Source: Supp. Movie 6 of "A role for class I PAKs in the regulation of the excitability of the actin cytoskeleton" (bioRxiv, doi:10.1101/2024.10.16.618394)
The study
The authors block PAK kinase activity in cultured cells, mainly mouse embryonic fibroblasts (MEFs), with small-molecule inhibitors or mutant PAK constructs, and examine the actin cytoskeleton, membrane phosphoinositides and cell behaviour.

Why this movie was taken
It is one of a set in which fluorescent phosphoinositide markers are compared with actin in MEFs treated with the ATP-competitive PAK inhibitor G5555 (10 µM). The cells transiently express GFP-BTK PH, a marker of PI(3,4,5)P3, and red LifeAct, which marks actin (mApple in the text, mCherry in the figure legend). Imaging is by TIRF microscopy, which shows the ventral surface of the cell. Left panel: merge, BTK PH green and LifeAct magenta; middle: BTK PH alone; right: LifeAct alone. The printed clock runs from 0 to 39 min over 120 frames (about 20 s per frame). It is not clear whether the drug was added before or during filming; no addition is labelled in the two frames seen. Scale bar 10 µm.

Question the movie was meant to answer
Where is the PI(3,4,5)P3 marker on the ventral surface relative to actin in cells treated with the inhibitor, and how do the two signals behave over time?

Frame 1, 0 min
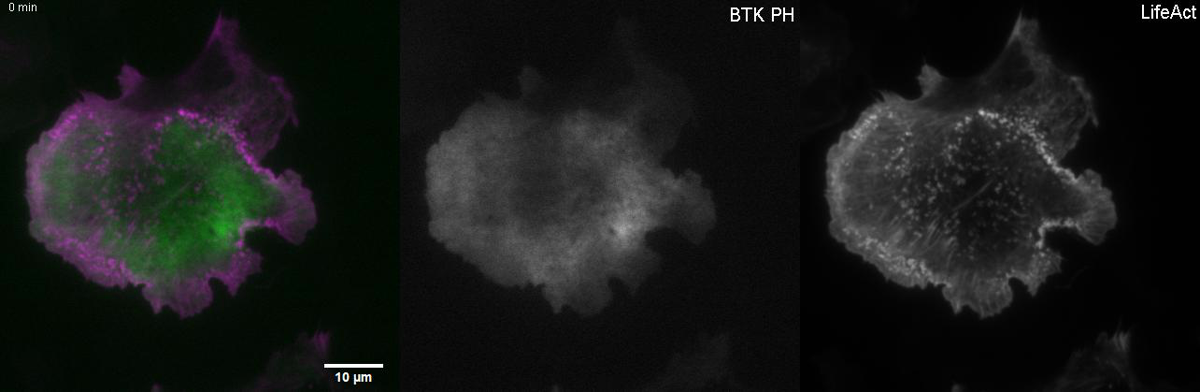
This mouse embryonic fibroblast couples membrane lipid signalling to the actin that spreads it and grips the substrate. PI3-kinase makes PI(3,4,5)P3 in the plasma membrane, where PH domains such as BTK's bind it, and phosphatases remove it. In other work, PI(3,4,5)P3 helps activate Rac, which drives branched actin assembly and also activates class I PAKs; PAKs in turn regulate actin turnover, contractility and adhesions. G5555 blocks PAK kinase activity, so the experiment asks how PI(3,4,5)P3 and actin are arranged without it. In the study's companion movies, untreated fibroblasts carry prominent stress fibres and acquire punctate actin waves or rings only after the drug; this cell already shows rows of puncta and few stress fibres, so the drug is probably acting.

BTK PH already divides the ventral surface: the body is about three times brighter than the thin upper extension, with one brighter patch inside a concave edge. LifeAct marks many compact puncta beneath the body, and the brightest are strung along the edge of this marker-rich area, including a row inside the cell where body meets upper extension. They could be podosome-like cores or actin at small adhesions. Thickness and unbound probe in the evanescent field may add to the contrast. The upper extension may be thin lamella or a neighbour.

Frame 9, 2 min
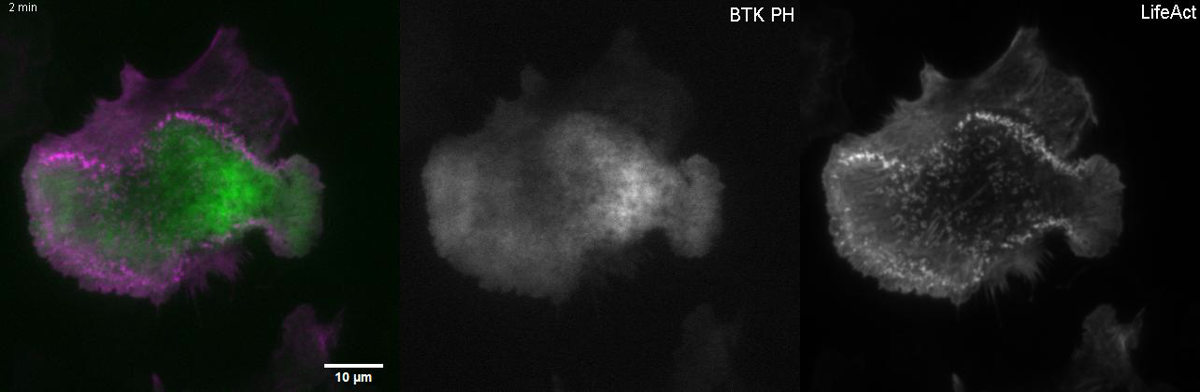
The cell is concentrating PI(3,4,5)P3 marker toward its side lobe and clearing it from other margins, with actin puncta marking the border. The small BTK PH patch brightens and broadens across the base of the side lobe, which fans outward, while the marker recedes from the opposite upper margin and the lower lobes; the far end keeps a moderate level of its own. LifeAct stays in those vacated areas. The lower lobes retract, leaving thin actin fibres.

Local PI3-kinase activity probably reinforces the bright area while phosphatases clear the lipid outside it, but thickness or closeness to the substrate could contribute. LifeAct does not brighten with the patch, which argues mildly against a purely optical effect. Scattered puncta give way to denser rows, and the row at the far end's upper side shifts a few micrometres inward as the marker recedes. A row that moves with the lipid border within two minutes suggests rapid turnover, as in an actin wave front, rather than stable adhesions. The border row continues unbroken between body and upper extension, which favours that extension being this cell's lamella.

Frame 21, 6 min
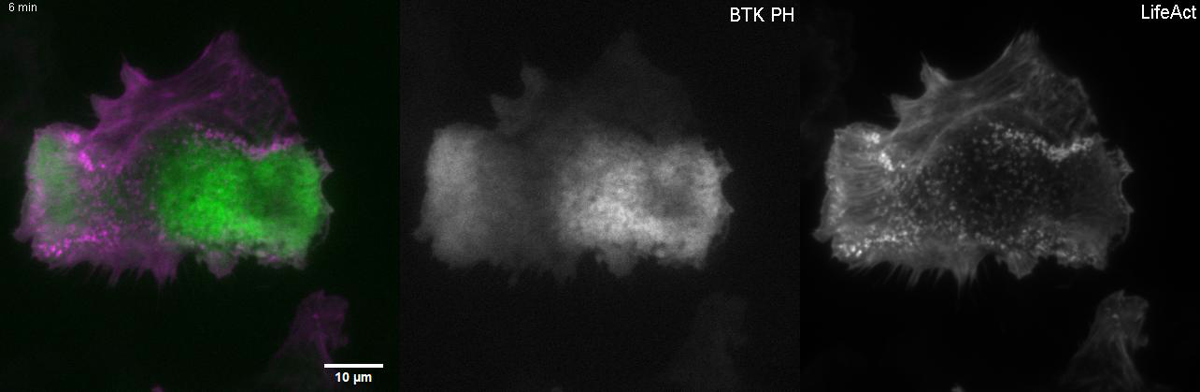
The cell now holds PI(3,4,5)P3 marker in two opposed territories. BTK PH rises first at the outer rim of the side lobe, apart from the older patch, and the two then merge. The far end keeps a narrowing but bright band of marker, while the ventral surface between loses it.

The old patch brightens against the lower concave edge before small protrusions fill that notch, and the row of actin puncta there breaks up. This order fits PI3-kinase signalling promoting Rac-driven protrusion, though marker and movement alone cannot prove cause. Where marker fades, the lower-left margin retracts, leaving spiky fibres, and puncta persist.

The upper border row loosens at its inner end but stays nearly continuous toward the rim, so the border is remodelled piece by piece. Oblique actin bundles become clearer across the marker-poor upper lamella, probably because myosin tension aligns filaments there. LifeAct stays low inside the bright territory, again arguing against cell thickness alone.

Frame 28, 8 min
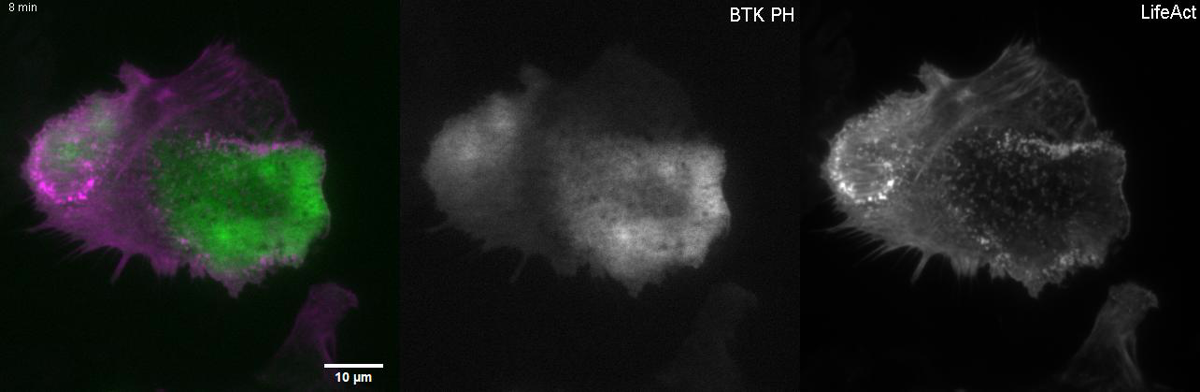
The far-end PI(3,4,5)P3 territory is moving across the ventral surface, its centre shifting about 8 µm in little over 2 min, and actin reorganises around it. BTK PH leaves the lower corner and spreads toward the notch beside the upper lamella. The notch fills as the marker arrives, while the vacated lower corner retracts into a tapering margin with spiky fibres. This again pairs marker with protrusion and its loss with retraction.

Actin puncta from the two separate clusters join into an arc along the territory's inner side, which then tightens around its trailing lower end. In Dictyostelium, circular actin waves likewise enclose a PI(3,4,5)P3-occupied territory and move as the lipid is made or degraded at their edge [PMC3199247]; a similar PI3-kinase–actin system may operate here, though podosome-like puncta regrouping is also possible.

The larger territory keeps its dim centre and advances with the lower protrusion. Its upper puncta row remains a near-continuous band toward the rim, with a broader scatter of puncta at its inner end.

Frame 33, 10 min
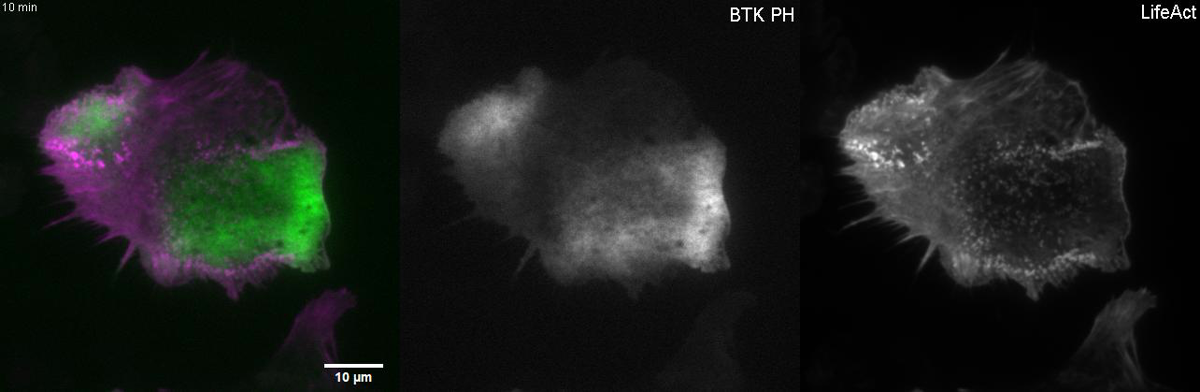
The far-end PI(3,4,5)P3 territory keeps travelling, and its actin follows from behind. BTK PH first intensifies beside the notch next to the upper lamella, then fills the upper half of that end while the lower half empties. The ring-like arc of actin puncta closes into a cluster, then flattens into an oblique band trailing the marker, displaced by about 4 µm in under 2 min. Puncta probably disassemble behind and reassemble ahead, as podosome-like cores could, though some sliding is possible. The vacated margin draws inward, leaving retraction fibres, probably as contractility outlasts local protrusive signalling.

The larger territory hollows out: marker fades from its upper inner part and concentrates at the outer rim and lower side. Its upper border row scatters at the inner end but stays continuous near the rim. The bright rim hardly advances except at its lower corner, so marker enrichment does not by itself ensure protrusion, qualifying the pairing I stressed earlier.

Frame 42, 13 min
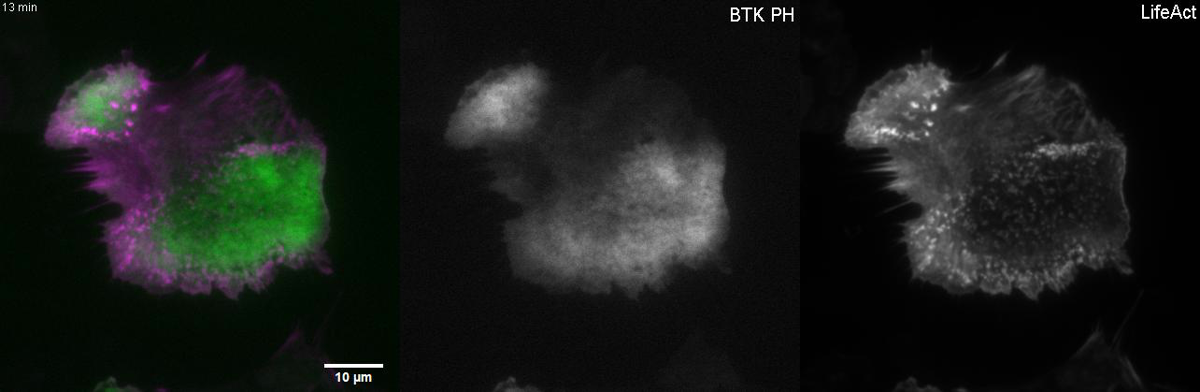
The larger PI(3,4,5)P3 territory is redistributing toward its inner lower side, and the cell rebuilds a protrusion there. A corner of BTK PH brightens briefly as a small fan spreads around the old retraction fibres, then marker extends thinly into the growing lamella. The fan starts about when the marker brightens, so this suggests mutual reinforcement rather than lipid leading. Meanwhile the outer rim loses its peak and does not advance. Marker also returns to the upper middle of the territory but keeps fading from its innermost upper part, so the hollowing was only partly reversed. The lower actin row condenses, then scatters as puncta into the advancing margin.

The far-end territory slows to a stop and fills its lobe, whose outer edge fans out. Its trailing band tightens into an arc, then resolves into fewer, larger puncta along the inner border. Several hold position for a minute or more, so not all puncta turn over as fast as I implied; podosome-like cores or small adhesions both remain possible. Between the territories, marker-poor membrane draws into a concave waist with spiky fibres, probably under contractile tension.

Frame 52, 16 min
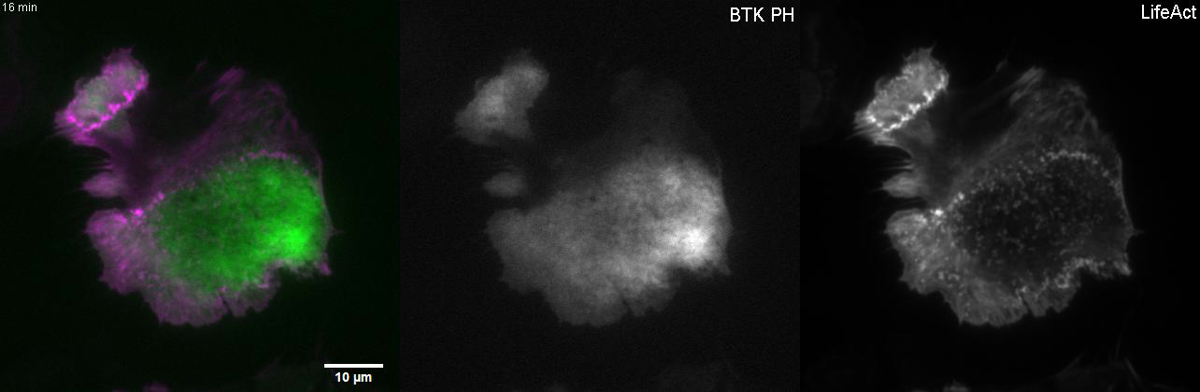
The larger PI(3,4,5)P3 territory now dominates the ventral surface, while the far-end one weakens and its lobe narrows. BTK PH extends toward the inner lower side, where the lamella advances by roughly 5 µm. There, coarse actin puncta give way to a finer, more diffuse LifeAct signal, probably reflecting a shift toward branched protrusive actin. Along the upper border, the thick row thins and lengthens into an arc of small puncta reaching the waist, so this actin boundary is remodelled as the territory expands.

The strongest BTK PH peak develops late, at the outer lower corner beside a newly concave margin, without protrusion there yet. This again separates marker intensity from edge advance.

In the far-end lobe, separate puncta condense into a nearly continuous band as marker fades, so the longer-lived puncta I noted still reorganise within minutes. The membrane behind loses both signals, leaving only a narrow connection and a small remnant at the waist; it may be retracting, or lifting out of the evanescent field.

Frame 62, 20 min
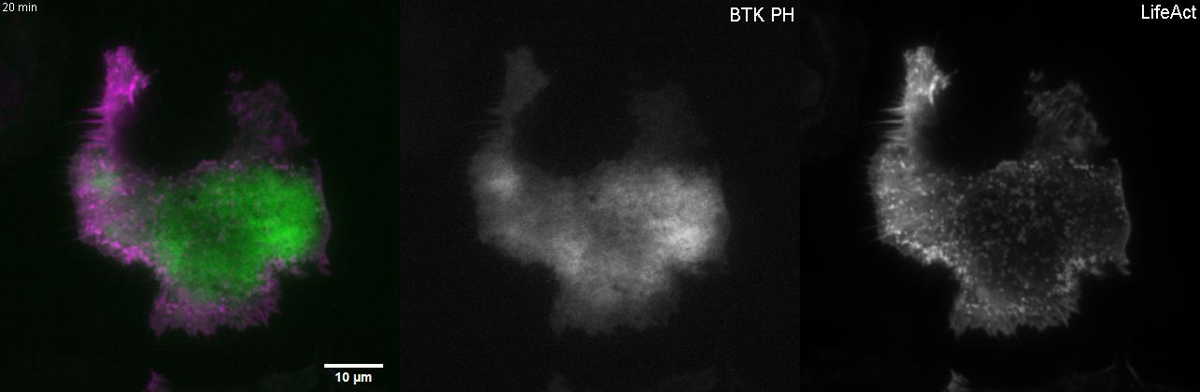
The main PI(3,4,5)P3 territory spreads through the waist while the far-end one collapses, leaving the cell with a single dominant territory. BTK PH reaches the inner side, and the small waist remnant, still separate at 17 min, re-spreads and fuses with the main lamella by 18 min, keeping a local marker peak. It was therefore not simply retracting, as I suggested at 16 min.

The far-end actin band breaks into separate puncta, which scatter as marker fades. The lobe then narrows into a LifeAct-rich arm with spiky fibres, probably pulled in by contractility. The marker-poor upper lamella also draws back or lifts off, losing much of its connection to the body.

The strong peak at the outer lower corner fades without producing protrusion, so marker alone is insufficient. Along the lower inner margin, fine, diffuse actin reverts to coarse puncta, then the edge indents beside a narrowing lower lobe. This suggests protrusive actin gave way to puncta and retraction, despite some marker remaining nearby.

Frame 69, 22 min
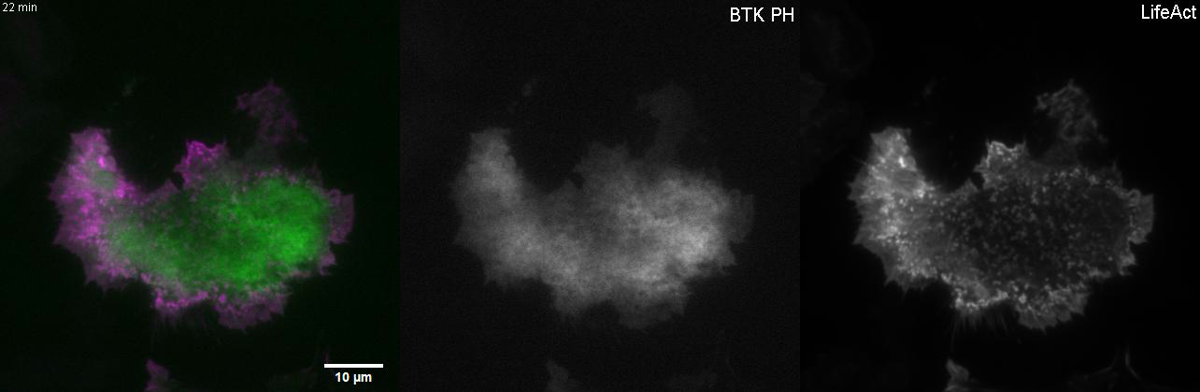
The cell finishes withdrawing its far-end arm while respreading around the dominant PI(3,4,5)P3 territory. The arm's narrow base dims to about half, but a faint LifeAct link to the body persists as the outer end of the actin-rich tip draws in by about 6 µm, and the tip leaves the evanescent field by 22 min. This fits contractility peeling it off the substrate from its outer end, with lifting probably contributing; the body need not have absorbed all of it yet.

BTK PH brightens toward the inner lower side by 21 min as the margin there fans out, then spreads more evenly. At the outer rim, a marker peak is already present before small lobes emerge, and it weakens as they grow. Near the upper lamella, however, a LifeAct-rich protrusion extends with little marker, so strong local enrichment is not required for protrusion either.

The lower lobe partly retracts into fibres while new lamella fills the adjacent notch. Coarse actin remains mostly peripheral, though smaller puncta persist throughout the marker-rich territory, so the separation is incomplete.

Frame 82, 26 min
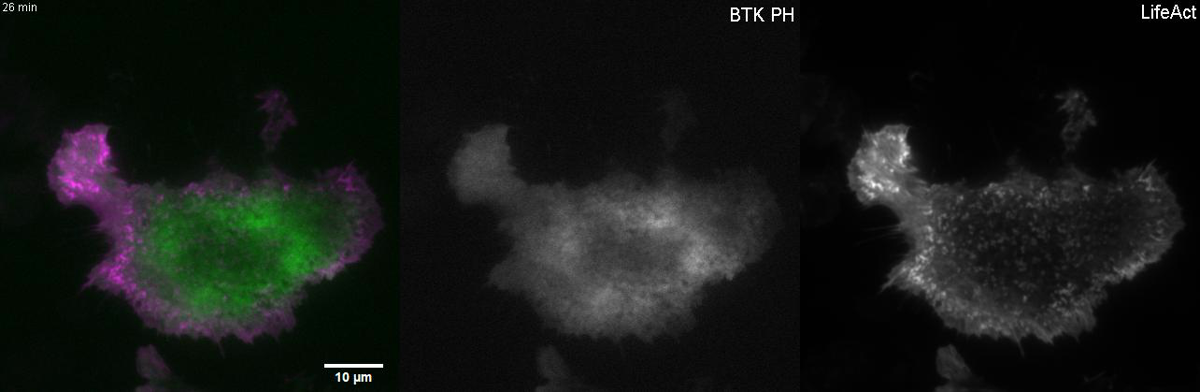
The cell is now respreading around one expanding PI(3,4,5)P3 territory while squeezing off its actin-rich, marker-poor lobe. BTK PH first peaks toward the opposite end, where a thin lamella then fans out that stays weaker in marker than the territory behind it. Marker next intensifies along the lower side, and by 25 min it also reaches the base of the lobe. There the lower indentation, deepest around 24 min, fills with lamella edged by fine LifeAct and short spikes, again fitting mutual reinforcement between lipid signalling and protrusion.

By 25–26 min marker thins centrally, leaving an irregular ring. PI(3,4,5)P3 may be spreading outward and being cleared behind; persistent central puncta argue against wholesale lifting, though not partial lifting.

The lobe loses marker, gathers coarse puncta at its base, then narrows to a neck as spiky edges draw in, probably under contractility. The protrusion near the upper lamella fades, and marker-containing lamella fills the adjacent notch, so extension without marker was short-lived there.

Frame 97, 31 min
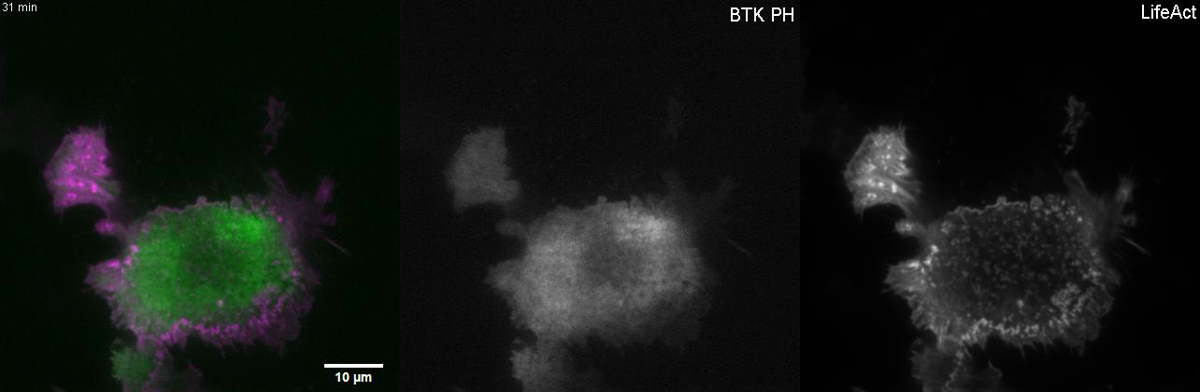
The cell is now contracting into a compact body around its PI(3,4,5)P3-rich membrane, its footprint falling by about a fifth, so the expansion I described at 26 min was only temporary. At the end opposite the neck, BTK PH fades first. The peripheral actin puncta persist until about 28 min, then give way to diffuse, streaky LifeAct with spikes as the lamella withdraws to thin fibres. This order fits loss of protrusive signalling followed by contractile retraction.

The marker ring breaks into two enriched regions. The neck-side one peaks near 30 min, after a small lobe has already emerged beside it. The upper one becomes strongest by 31 min, beside a scalloped, actin-outlined margin. A cluster of actin puncta gathers inside the opposite lower margin, again showing partial mixing with marker.

The neck thins and loses most of its marker but keeps a dim, diffuse LifeAct bridge to the marker-poor lobe, which stays spread with coarse puncta; the bridge is probably thin or partly lifted rather than broken. The separate patch below spreads toward the body as it gains marker; it came in from outside the field, so it is probably a neighbour.

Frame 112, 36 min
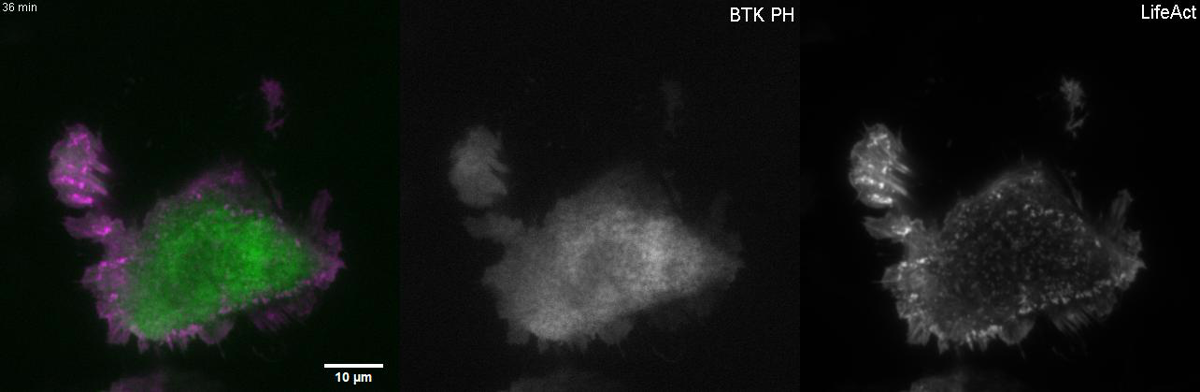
The cell is re-polarising into a wedge while its footprint stays almost constant, so the compaction I described at 31 min has halted. The upper BTK PH peak is present before the adjacent margin makes its main advance, then weakens as that edge moves out behind a thin LifeAct rim. By 34 min, actin puncta fill the marker-poor strip behind this edge; by 36 min they have largely faded, leaving a faint lamella that is probably disassembling or lifting. Protrusive actin thus again gives way to transient puncta.

BTK PH next concentrates toward the corner opposite the neck as it sharpens into a point. Meanwhile the lower margin pulls in, leaving fibres, and its puncta cluster thins to a row, probably combining contraction with actin turnover. Marker later brightens at the lower neck-side corner.

The neck-side lamella broadens despite weak marker and joins the small neck remnant. The actin-rich lobe shrinks into a serrated outline, still joined to the body by a dim LifeAct bridge that carries almost no marker. The lower patch peaks in marker around 32 min, then fragments and withdraws.

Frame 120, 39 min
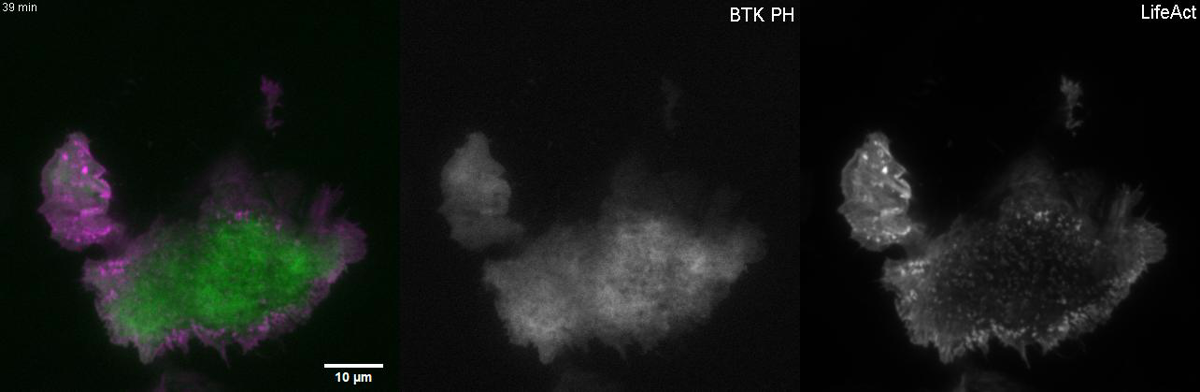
The cell respreads along its long axis, and its actin-rich lobe rebuilds a broader, marker-containing connection. BTK PH peaks beside the upper margin at 37 min, then toward the corner opposite the neck by 38 min. That corner has already begun to round out and advances about 4 µm overall as the peak evens out. Lamella fills the lower indentation there behind a fine LifeAct rim, again fitting mutual reinforcement rather than a fixed lipid lead. The old upper lamella keeps dimming, and puncta regroup along the marker's retreating border.

The lobe and neck remnant spread toward each other and fuse by 37 min, replacing the dim bridge with spread membrane. The serrated gaps then fill with only modest marker, leaving a faint link to the body. The lobe was therefore stretched from the body but not severed.

Across the movie, the brightest actin puncta mostly line the shifting borders of the PI(3,4,5)P3 territories, or fill marker-poor lobes, while smaller, dimmer puncta remain common inside the territories. This movie alone has no untreated comparison, so the link to PAK inhibition rests on the study's before-and-after movies.

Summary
The fibroblast couples PI(3,4,5)P3 signalling to actin remodelling in ventral territories that form, move and disappear within minutes. PI3-kinase and phosphatases probably set the lipid level, Rac-driven actin extends the edge, and myosin probably retracts it; only the marker and actin are seen here. At 0 min BTK PH already fills the body and avoids the upper lamella, with rows of actin puncta at the border. By 6–8 min two territories occupy opposite ends, separated by marker-poor membrane with oblique actin bundles. The far-end territory travels at about 3 µm per min until about 11 min, trailed by a band of actin puncta, then weakens; by 22 min its arm has withdrawn. The other territory expands through the waist, thins centrally at 26 min, contracts by 31 min and partly respreads by 39 min. A marker-poor lobe is drawn out on a dim actin bridge that never breaks, then reconnects more broadly. Marker gain often accompanies spreading and marker loss retraction, but neither pairing is strict.

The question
Largely answered for position. PI(3,4,5)P3 marker forms broad ventral territories, and the brightest actin mostly lies at their borders: in most frames checked, about 80–98% of the brightest LifeAct is within 2.5 µm of a border, against 36–50% of the cell area, and little of it is at the cell's outer edge. The exceptions are marker-poor lobes, as at 20 and 36 min. Small puncta are about as dense inside territories as elsewhere, only slightly dimmer. Over time, rows and arcs move with the borders. Across the cell, marker change and edge movement coincide (correlation about 0.5), with marker change tending to start earlier by up to about a minute. LifeAct near the edge rises too, so closer contact with the glass may contribute, and order does not establish cause. In a companion movie, the PI(4,5)P2 marker PLC PH is about 3–5 times brighter outside an actin ring than inside it, which argues against an optical explanation of the territories. This movie alone cannot attribute the behaviour to PAK inhibition, but companion movies show cells with stress fibres developing punctate actin waves, which the study places after the drug.

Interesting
1. Actin puncta trail the far-end territory by a few micrometres (6–10 min). In Dictyostelium, actin waves enclose PI(3,4,5)P3-rich membrane and need PI3-kinase [PMC3199247]. The movement is clear; the same circuit here is a guess. Test with acute PI3-kinase or Arp2/3 inhibition during a wave.

2. Puncta form rows, arcs and clusters, some lasting over a minute, others vanishing. The study finds rings of cortactin-positive puncta in fixed inhibitor-treated cells, and macrophages engulfing targets form rings of short-lived podosomes with Arp2/3 and vinculin [PMC12111861], so podosome-like cores are now likelier than plain adhesions; identity here is untested. Image paxillin or vinculin and matrix degradation, with faster single-punctum tracking.

3. An actin-containing, weakly marked fragment stays where the upper lamella withdrew. Its faint link to the body is still visible at 26 min and lost by about 29 min, and it shrinks by half by 38 min. It may be adherent membrane left behind because adhesions failed to release. Its persistence is clear; true detachment is only moderately likely. Test with three-dimensional membrane imaging, adhesion markers and photobleaching for continuity, with and without G5555.

